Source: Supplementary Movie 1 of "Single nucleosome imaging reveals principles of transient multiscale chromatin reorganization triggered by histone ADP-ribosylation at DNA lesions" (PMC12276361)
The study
The authors combine laser micro-irradiation with live imaging of human U2OS cells to follow chromatin at several scales (overall compaction, a tagged locus, single histones) after DNA damage, and test the role of ADP-ribosylation.

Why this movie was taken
It is a typical example of the raw single-molecule data and tracking. One live U2OS nucleus expresses histone H2B fused to HaloTag, labelled with the photoactivatable dye PA-JF549. In this assay 405 nm light (one pulse every 10 frames) switches on a few molecules at a time and a continuous 561 nm laser excites them, so bright spots are individual labelled H2B molecules. Coloured lines are the computed trajectories of individual histones; what each colour means in this movie is not stated. Single panel, 2D imaging, 10 ms per frame; the file seems to show each frame about twice. The camera pixel is 160 nm, but the movie may be rescaled and the frames shown have no scale bar or clock. No laser damage or drug is mentioned for this movie.

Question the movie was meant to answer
Can individual H2B molecules be detected and followed in a living nucleus, for how long, and how do they move?

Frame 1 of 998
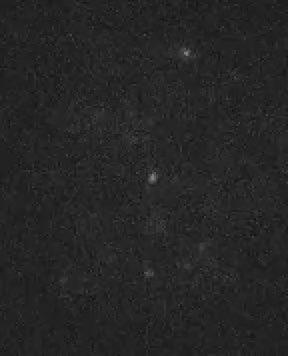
The nucleus of a living U2OS cell holds its DNA wrapped around histone octamers, each normally containing two copies of H2B. From other work, most H2B sits stably in nucleosomes and exchanges over minutes to hours, so on a millisecond scale a bound H2B moves only as its chromatin fibre moves: thermally driven jiggling, held back by the linked polymer and its crowded surroundings. A small unincorporated pool, bound to chaperones or free, diffuses much faster. Each HaloTag-H2B that becomes photoactivated therefore reports either local chromatin motion or the free pool, and the experiment asks whether single molecules last long enough before bleaching or leaving focus to tell these apart.

At this moment nearly all the tagged histones are dark, so the chromatin that fills the nucleus is invisible and even the nuclear edge cannot be drawn. Two H2B molecules stand out as compact spots far apart, with a dimmer third and a few faint, diffuse patches. The compact spots suggest histones that stayed nearly in place during the 10 ms exposure, probably in nucleosomes; the faint patches could be out-of-focus molecules, fast-moving H2B or background. No trajectory is drawn yet, and a single frame cannot establish mobility.

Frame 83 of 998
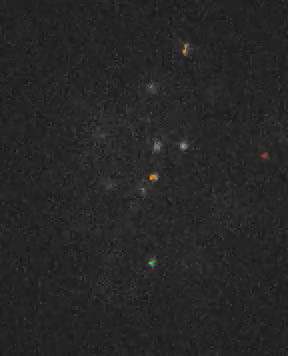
Chromatin is holding individual histones nearly in place: the central H2B stays at the same site over this interval, about 0.8 s at 10 ms per frame, and its trajectory folds into a knot smaller than its own blurred spot. Labels tend to light up at 10-frame intervals, as expected for one activation pulse per 10 camera frames, which supports this timing; it halves if each shown frame is a repeat. Freely diffusing H2B would probably have left this site or the focal plane within tens of milliseconds, so this strengthens the earlier guess that the molecule is in a nucleosome, jiggling with its tethered fibre. The uppermost H2B also stays local, but it dims, its track is replaced, and at the end a single step stretches the new path. A looser fibre or a second nearby label could explain that.

The lower H2B is tracked and then disappears, probably by bleaching or leaving focus. A spot with a separate trajectory later appears slightly away from that site, more likely a newly activated histone than the same one moving. Other H2B molecules light up near the centre, beside the uppermost one and to one side, so activation is replacing losses while keeping labels sparse.

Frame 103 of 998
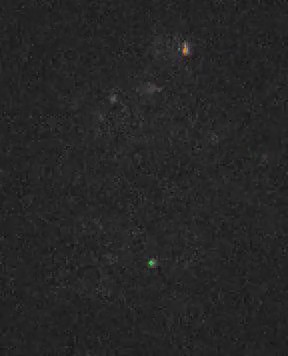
Chromatin keeps its histones in place while their dyes switch off, so tracking here is limited mainly by how long each label emits, not by how long H2B stays bound. Over about 0.2 s, the central tracked H2B vanishes first, then the two bright molecules above it go one after the other. None visibly drifts away first, which fits bleaching or a dark state of the dye better than release from a nucleosome, though a move out of focus remains possible. The H2B at the far side holds its position until late, then loses its trajectory and leaves at most a faint trace.

The uppermost and lower H2B molecules persist. The uppermost adds no outward path and stays within its earlier footprint, so its elongated track is weaker evidence for a looser fibre than I suggested. The patch below it stays broad and faint, probably one or more out-of-focus histones. One new spot appears nearby, so losses outpace activation in this interval.

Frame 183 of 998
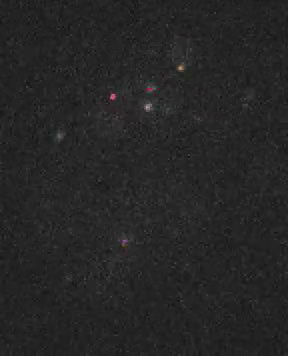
Chromatin again confines most of its H2B, but a mobile H2B now probably wanders among the bound ones, over about 0.8 s. Right of centre a blurred signal appears in nearly every frame for about 0.4 s, shifting by roughly 0.9 µm between the successive images examined (20 ms apart, taking the picture as a twofold enlargement of 160 nm pixels) and roaming over a few micrometres. Its blur and speed suit unincorporated H2B, although it is untracked and more than one molecule could contribute. In other U2OS work H2B-Halo is overwhelmingly bound, with a fast free pool whose blur makes it easy to undercount (PMC5809147).

The left-hand H2B, dim before, is now tracked to a tight cluster at one site, and two more molecules appear and hold position near it, as expected for nucleosomal histones. The lower H2B stays put until late, then vanishes without drifting, probably by bleaching. Another H2B had already appeared faintly to one side while it still shone, so the spot now there is a separate molecule.

The uppermost H2B site fades and regains signal repeatedly under different trajectories before going dark. My earlier note treated it as one persistent molecule, but blinking of one dye or several close labels fits as well, so its elongated path says little about fibre mobility.

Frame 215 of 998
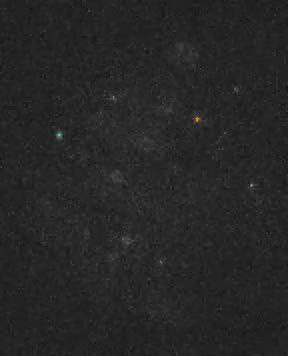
Chromatin still confines most visible H2B, but two signals now suggest the mobile pool, over about 0.3 s. Right of centre a blurred H2B hops by more than a micrometre between successive images, lingers, then fades near two newly lit spots. Near the bottom another broad blur wanders about 2.5 µm across over roughly 0.15 s and is lost. Both move far more between images than the bound histones do and return to no fixed site, as expected for unincorporated H2B diffusing between chromatin fibres. Neither has a trajectory, so some steps could still join different molecules.

The clustered H2B, its bright central neighbour and the upper-right molecule all go dark at nearly the same time without drifting first, probably by bleaching or blinking. A weak spot later returns at the clustered molecule's site, which favours blinking or a second label nearby. The site above the central neighbour likewise fades, revives under a new trajectory and disappears, so trajectory length underestimates how long a histone stays bound.

The far-left H2B gains a tight track, and a new one to the right of centre holds its position, both as expected for nucleosomal histones. The lower site loses its tracks but keeps a broad glow, possibly H2B out of focus.

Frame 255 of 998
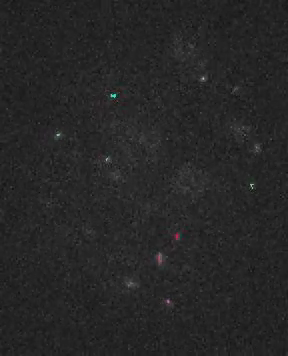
Chromatin keeps most labelled histones at fixed sites, but a mobile H2B is now followed in the upper right, over about 0.4 s. A signal appears roughly 1.3 µm from a tracked H2B just as that one goes dark, gains a short kinked track, then blurs and wanders away in steps of about 0.7 µm per 20 ms, as freely moving H2B should. It could be that histone being released, but a newly activated label arriving at the same moment is at least as likely. Near the bottom a second blurred signal shifts more than a micrometre between images and then pauses, probably also mobile.

The far-left H2B holds its place even after its first trajectory ends, and the upper-left one stays put while its track is replaced by another. The far-right H2B goes dark, then is tracked again at the same site. Broken tracks thus mark dye or detection gaps, probably not release from nucleosomes. The lower-central H2B brightens and its path stays within an elongated footprint; three other compact molecules appear, two of them already tracked below centre. The broad glow at the lower-left site sharpens into a tracked spot, blurs again and is gone by the end, which fits a histone crossing the focal plane, or a new label over an out-of-focus one.

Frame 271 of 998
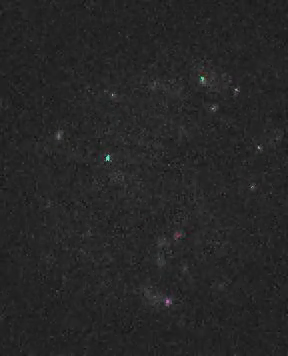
The mobile upper-right H2B drifts on as a faint blur and is soon lost, probably leaving focus or bleaching, while chromatin holds most other visible H2B in place over about 0.16 s. The far-left, left-central, upper-right and bottom molecules stay at their sites as their dyes flicker, and the left-central one gains a dense, tight track, as expected for nucleosomal histones. Three molecules along the right side are tracked briefly, lose their tracks and still shine at the same sites, so these gaps again come from dye signal or detection rather than histone release. The lower-central H2B dims into a faint blur, then regains a weaker signal under a short new track, probably from blinking or brief defocus.

The elongated path just below it ends when its molecule dims. That site later brightens again beside a second, separate spot, then both fade to haze. Closely spaced labels may therefore have contributed to that elongation, which is weak evidence for a looser fibre. The blurred signal near the bottom pauses and vanishes, and another blur later appears nearby; mobile H2B is possible, but a gap of several frames separates them.

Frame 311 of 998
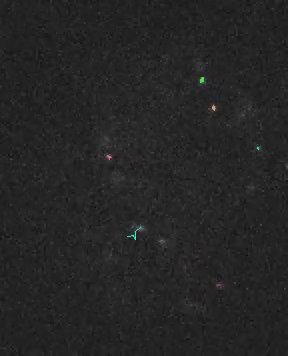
Another mobile H2B now shows itself, this time with a trajectory, over an interval of about 0.4 s. Left of the lower centre a blurred signal shifts, gains a track of a few long, kinked steps within about 0.1 s, and its glow now lies at the far end, more than a micrometre from where it began. The path extends well beyond the tight knots elsewhere, as expected for unincorporated H2B diffusing between chromatin fibres. Glow and track advance together through successive images, which strengthens the case made by the earlier wandering blurs, but so short a track could still join separate molecules.

Chromatin meanwhile holds the upper-right H2B and its neighbour in place. The left-central H2B dims almost to nothing, then is tracked again at the same site, as is one on the right, favouring blinking over release. The far-left and bottom molecules vanish without drifting, probably by bleaching. Bound histones thus outlast many frames, while the mobile one gives few positions.

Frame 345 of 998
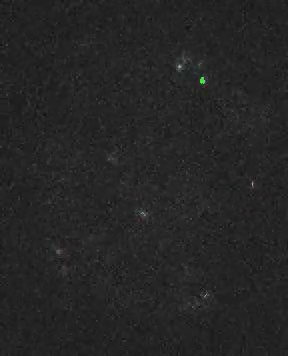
A mobile H2B seems to pause and then move again, while chromatin holds its bound histones steady and many labels turn over, over about 0.34 s. The mobile molecule of the last frames loses its track and goes unseen briefly. A signal then appears close to where it was lost, sharpens and stays nearly still for about 0.05 s, then moves off along a short curved track of roughly a micrometre before blurring away. Transient holding on chromatin could do this, for the same H2B or a second one. Later signals nearby stay at fixed positions and are probably separate labels.

The upper-right H2B shines throughout and its dense track adds almost no footprint, so this fibre only jiggles locally. The left-central molecule also stays put until its track ends late, leaving a faint blur at the same site. The bottom and far-right tracks end without drift, probably through dye loss. New labels appear: two H2B molecules at the lower left and one beside the upper-right molecule keep their sites. A right-hand site and the one just above the upper-right molecule regain signal under short tracks, favouring blinking or nearby labels.

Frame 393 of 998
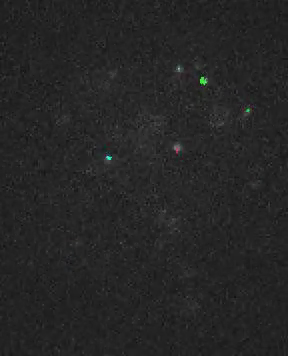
Chromatin still confines most labelled histones over about 0.5 s, but one site now wanders measurably. The upper-right H2B outlasts its neighbours, and its dense track spreads slightly to one side as its glow shifts that way. The fibre is probably creeping slowly around its tethered position, although localisation error also widens long tracks.

A newly activated H2B near the centre moves about 0.4 µm, nearly its own blurred width, in one direction within roughly 0.1 s, leaving a short straight track. That is more than the tight knots show but far slower than the wandering blurs, so it may sit on a looser fibre or be transiently mobile; too few positions exist to decide.

The left-central H2B regains a tight track at the site of its earlier blur, and the far-right one flickers in place, favouring blinking or brief defocus over release. The upper-right molecule's neighbour disappears and then returns almost exactly where it was. The bottom and lower-left histones vanish without clear drift, probably by bleaching, while another H2B gains a track at the right.

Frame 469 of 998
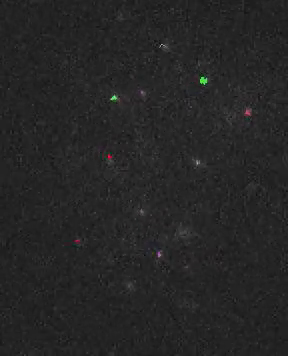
A mobile H2B of a slower kind is now followed, over about 0.8 s. The central molecule turns from its first short path and travels toward the right side of the nucleus for roughly 0.4 s, covering about 1.8 µm with a near-pause midway, signal and trajectory advancing together before it blurs and disappears. That excursion favours transient mobility over the looser fibre I considered last time. Its spot stays compact and its spread corresponds to a few tenths of a µm²/s, several-fold or more below the blurred wanderers, so it may be chaperone-bound or pausing on chromatin. A neighbour lights up near its starting point, but the moving spot is visible throughout, so mislinking is unlikely. One roughly directional path does not demonstrate active transport.

Chromatin elsewhere holds its histones: the upper-right track barely widens, and a new upper-left H2B stays local. The left-central and far-right molecules are re-tracked at their old sites, again pointing to label or detection gaps. A lower-left site also regains signal, while a lower-central H2B keeps its place. Near the upper edge a blurred H2B has just left a short curved track and may be mobile.

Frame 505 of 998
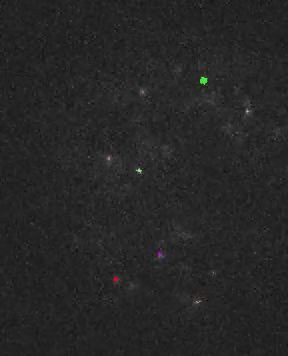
Chromatin keeps its bound histones confined over about 0.36 s, and no H2B is followed for as long as the earlier mobile one. The blur near the upper edge shifts while fading over less than 0.1 s, as a mobile H2B leaving focus might, but it is too weak to be sure. The upper-right H2B remains tracked with virtually no gain in footprint, so the slight creep I suggested earlier has not continued; confined jiggling plus localisation error explains its track better. New H2B molecules near the centre and at the lower left are picked up and build only small knots, as expected for nucleosomal histones.

The left-central H2B loses its track and nearly vanishes, then shines again at the same site, while the far-right one outlasts its trajectory, again pointing to dye or detection gaps. Near the bottom, an H2B sharpens from a blur, softens, then gains a short track, probably crossing the edge of focus, though blinking could contribute. Several other labels disappear without resolved drift, including one beside the upper-left site. A blur below the upper-right molecule is equally brief; it could be mobile or out-of-focus H2B.

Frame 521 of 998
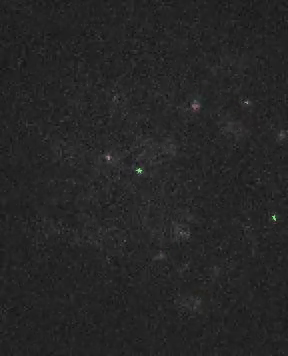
Chromatin keeps its bound histones confined while several labels run out, over about 0.16 s. The long-lived upper-right H2B keeps its tight footprint until its track abruptly ends, and nothing bright remains there, as expected for bleaching or a dark state. Below it, haze condenses into a spot that shifts slightly and is then tracked. Because this signal appeared about 1.5 µm away while the old track was still drawn, it is probably a separate H2B coming into focus. Release of the long-lived molecule cannot be excluded, since its dense track hides whether it still shone.

The left-central H2B and its neighbour near the centre hold their sites, and a new molecule at the right stays put long enough to gain a short track. The lower-left H2B vanishes, while the lower-central and bottom ones fade to blurs.

The far-right signal seems to hop about 0.6 µm, but two spots shine there together before the first disappears. Two close labels exchanging brightness explain this better than fibre motion.

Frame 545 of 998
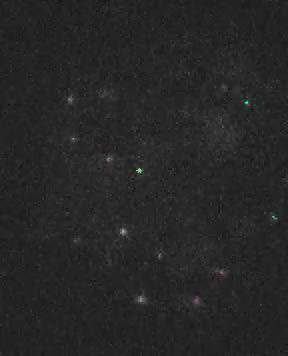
The H2B below the old upper-right site is mobile: over a few frames it shifts sideways, stretches a short track to about a micrometre, jumps a further micrometre and fades to haze, as unincorporated H2B should. The same signal advances from image to image, so separate short-lived labels are a less likely explanation. Chromatin keeps its bound H2B confined while activation refills the field, over about 0.24 s. The central neighbour's track gains almost no footprint, and the left-central H2B still shines in place after its track ends. The right-hand and bottom sites dim or blur, then are tracked again where they were, which favours blinking or brief defocus over release. The far-right signal stays at the second of its two positions and never goes back to the first, as expected if a second label took over from one that bleached.

Several H2B molecules light up almost together midway, perhaps after one photoactivation pulse. Most then hold position, as expected for nucleosomes. Closer to the centre, a blur lingers, then a sharper spot appears beside it and vanishes; separate short-lived labels could explain that.

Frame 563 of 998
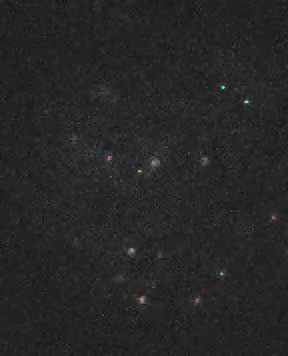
Chromatin continues to hold its bound histones in place while their dyes flicker, over about 0.18 s. The central neighbour loses its track, dims to a trace, then shines and is tracked again at the same site within about 0.1 s. The upper-right and lower-right H2B molecules blur and recover in the same way, too quickly and too exactly in place for release and rebinding to be likely; blinking or brief defocus fits better. In other work the same dye blinks, each molecule being detected several times on average before it is lost (PMC7536177).

The bright lower-central H2B might seem to hop a short distance, but a second molecule lights up beside it while it still shines. The first then vanishes without drifting, probably by bleaching. The upper-left H2B also disappears in place, and the broad haze below the upper-right site fades, as out-of-focus histones might.

Two H2B molecules appear together near the centre only at the end, perhaps after a photoactivation pulse, so their mobility is still unknown. No H2B visibly travels.

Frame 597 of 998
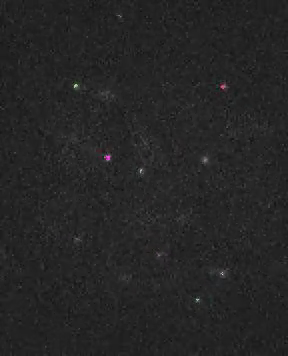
Chromatin keeps its bound histones at fixed sites while bright labels are lost, over about 0.34 s. Of the two H2B molecules that had just lit up near the centre, one vanishes within about 0.1 s. The other holds its site throughout without a visible track, scattering by only about 30 nm around its mean, so a missing track does not mean a mobile histone. The bright lower-central and bottom molecules also disappear in turn without drifting, as expected for bleaching.

The left-central H2B stays tracked within its small footprint, and a new upper-left molecule builds an equally tight knot, as nucleosomal histones should. The upper-right and bottom-right sites dim and are tracked again in place. The lower-right H2B softens to haze and then sharpens where it was, as do weaker signals at the lower left and beside the lost lower-central molecule. Brief defocus or blinking explains this better than release. The companion of the upper-right H2B leaves only a passing blur, too little to show diffusion.

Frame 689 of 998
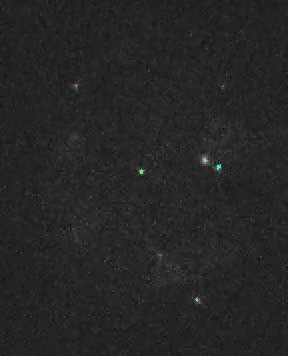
Chromatin holds its histones so steadily that two neighbouring H2B molecules keep their spacing of about 1.2 µm for much of this interval, about 0.9 s. The one right of centre shines throughout; a second lights up beside it midway and builds a tight knot without the two converging or parting. Both are probably nucleosomal, on nearby stretches of chromatin, though a 2D view cannot show whether they share a fibre.

The left member of this pair is the H2B that earlier held its site untracked. It now gains compact tracks there, confirming that its missing track did not mean mobility. Closer to the centre, the left-central molecule's neighbour is also tracked again into a tight, long-lasting knot. The left-central molecule itself vanishes without drifting, probably by bleaching. The upper-right, bottom-right and lower-central sites fade and recover in place, again favouring blinking or defocus over release.

An H2B below and to the left of the upper-right site appears as a blur, sharpens, blurs again and disappears without clear lateral movement, as a histone moving through focus might. Several others last too briefly to classify, and none visibly travels.

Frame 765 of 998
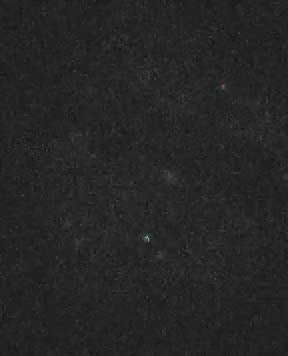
Chromatin keeps its histones in place while labels drain away over about 0.76 s, leaving few bright H2B molecules by the end. The neighbouring pair right of centre goes dark one at a time: the left member vanishes first, while the right one blurs, is tracked again at the same site, then disappears. The central H2B keeps its tight footprint until it too is lost. None drifts first, so bleaching or dark states are more likely than release.

The upper-right and lower-central sites again flicker in place, and a new H2B beside the lower-central one holds position at the end. A haze near the centre stays put for roughly 0.5 s, too long for a freely diffusing molecule. It is probably bound H2B out of focus, so blur without displacement is poor evidence of mobility.

Near the upper edge, one H2B leaves a short, curved track and is soon gone. It may be mobile, but has too few positions to tell.

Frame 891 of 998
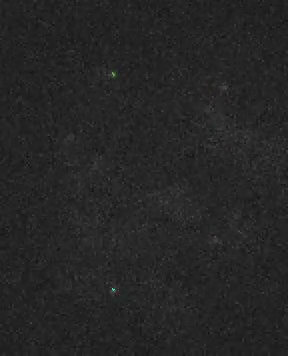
Chromatin holds several H2B molecules at fixed sites for most of about 1.3 s. The lower-central H2B keeps its place while its signal weakens, recovers and passes through successive tracks, and it is gone only at the end. The upper-right site also stays put but dims to a blur. Neither site drifts appreciably, so their fibres probably jiggle around stable average positions, although several labels blinking at one site remain possible.

Near the bottom, an H2B appears as a broad bright spot, almost fades, then is tracked compactly at the same site through to the end. The lower-left H2B sharpens from haze, holds its site, then fades. Brief defocus or blinking explains both better than release and rebinding.

Other labels turn over: the lower-central neighbour and the central haze disappear early, and a new upper-left H2B is tracked at the end. No H2B can be followed travelling, but unbound histones may be too brief to link.

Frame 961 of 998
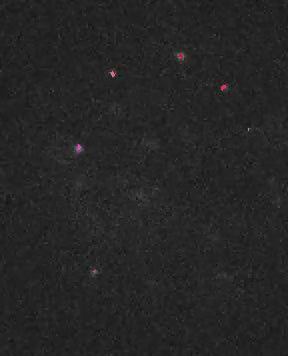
An H2B below the upper-right site seems to arrive and be held: a blur shifts by about a micrometre between images over roughly 0.06 s, then a compact spot stays within about 0.2 µm for some 0.2 s, leaving a kinked path about as wide as itself, and disappears. A mobile H2B captured on chromatin would look like this, though a newly lit bound histone near a passing one fits too, and this hold is far too short to show incorporation into a nucleosome.

Chromatin meanwhile regains several visible H2B molecules as activation replaces lost labels, and most hold their sites over about 0.7 s. The upper-left H2B shines throughout and its track stays tight. The upper-right H2B dims to a blur, then is re-tracked in place with a compact path. On the left, another softens and sharpens without shifting, while a newly lit one near the upper edge keeps its position, all consistent with nucleosomal histones.

The bottom H2B and a far-left one vanish without drifting, probably by bleaching. The far-right one lasts too briefly to classify.

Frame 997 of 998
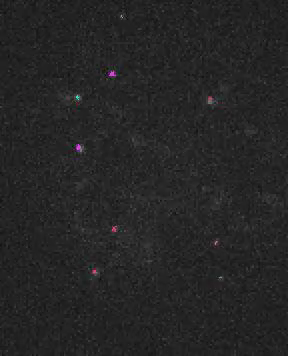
Chromatin ends the movie as it has behaved throughout, holding most visible H2B at fixed sites for about 0.36 s while labels turn over. The left-hand and bottom molecules stay put, and the upper-left H2B dims, then builds a new tight track at the same site. A newly lit H2B between the upper-left and left-hand ones also keeps its place, as expected in nucleosomes.

The upper-right H2B might seem to hop a micrometre or so, but a second molecule lights up beside it while it still shines; the first then fades to haze. The H2B near the upper edge vanishes without drifting, probably by bleaching. An untracked molecule near the bottom holds still before disappearing.

Single histones can thus be followed, mostly as locally confined chromatin. Dye lifetime, blinking and focus limit the tracks, and the blurred, fast-moving signals seldom gained one, so unbound H2B is probably undercounted.

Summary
Chromatin tethers nucleosomal H2B to a long, crowded polymer, so a bound histone jiggles locally while unbound H2B diffuses away. Sparse photoactivation shows a few of these histones at a time over about 10 s at 10 ms per frame (labels tend to light up at 10-frame intervals, as expected for one pulse per 10 camera frames; about 5 s if each frame is a repeat). From the first 0.8 s onward, most trackable H2B stays at fixed sites with knot-like paths no larger than its own spot. The upper-right H2B is tracked for about 2.6 s (2.6–5.2 s) with little gain in footprint, and the left-central site still shines at about 6.4 s. Most labels vanish without drifting, probably by bleaching, and many sites recover in place, favouring blinking or defocus over release. Mobile H2B is a visible minority: about a dozen blurred signals wander a micrometre or more through successive images, mostly without tracks (for example near 1.4–1.8, 2.4–2.6, 3.1 and 5.2 s), and one compact H2B travels more slowly at 3.8–4.3 s. Activation replaces losses unevenly, with few bright molecules near 7.7 s and several confined ones at the end. Chromatin shows no overall change.

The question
Largely yes for bound H2B, only partly for mobile H2B. Individual molecules are clearly detected and can be followed, from a few frames to about 2.6 s. Taking the picture as a twofold enlargement of 160 nm pixels, clean bound spots scatter by only about 20–50 nm around their mean, close to localisation error (frames 533–611), as expected for chromatin whose nucleosomes are confined to a radius of roughly 0.14 µm in other human cells (PMC6504897). Mobile signals instead shift about 0.7–0.9 µm in 20 ms, corresponding to several µm²/s (frames 137–175, 199–213, 239–261, 303–329, 515–525); such chains vanish when frame order is shuffled. The slow traveller (383–433) moves at a few tenths of a µm²/s. Trajectories often break while the molecule still shines, and fast molecules blur and leave focus, a known bias of this method (PMC5809147), so track length measures dye and detection rather than binding time. One movie cannot give a bound fraction.

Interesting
First, one central H2B keeps a compact spot yet travels about 1.8 µm in 0.4–0.5 s with a near-pause midway (frames 383–433), between the bound and fast classes. It may be chaperone-bound or alternately binding and diffusing. Confidence is moderate that it moves, low on the cause. Perturbing chaperones and comparing many tracks with a freely diffusing HaloTag control would test this.

Second, some signals seem to switch state: one holds still and then moves off (319–329), another moves and is then held for about 0.2 s (897–925), and a mobile one appears 1.3 µm from a bound H2B just as that one goes dark (237–239). Capture and release would look like this, but so would chance pairing of separate labels. Confidence is low. Sparser activation, stroboscopic exposure and a state-switching analysis over many cells would test it.

Third, some sites go dark and relight in place, notably the left-central one between about 2.6 and 6.4 s. Recurrence is clear, its cause is not: one blinking dye, defocus, or several labelled H2Bs in a nucleosome or cluster. The dye does blink in other work (PMC7536177). Fixed-cell blinking statistics, sparser labelling and 3D tracking would separate these.

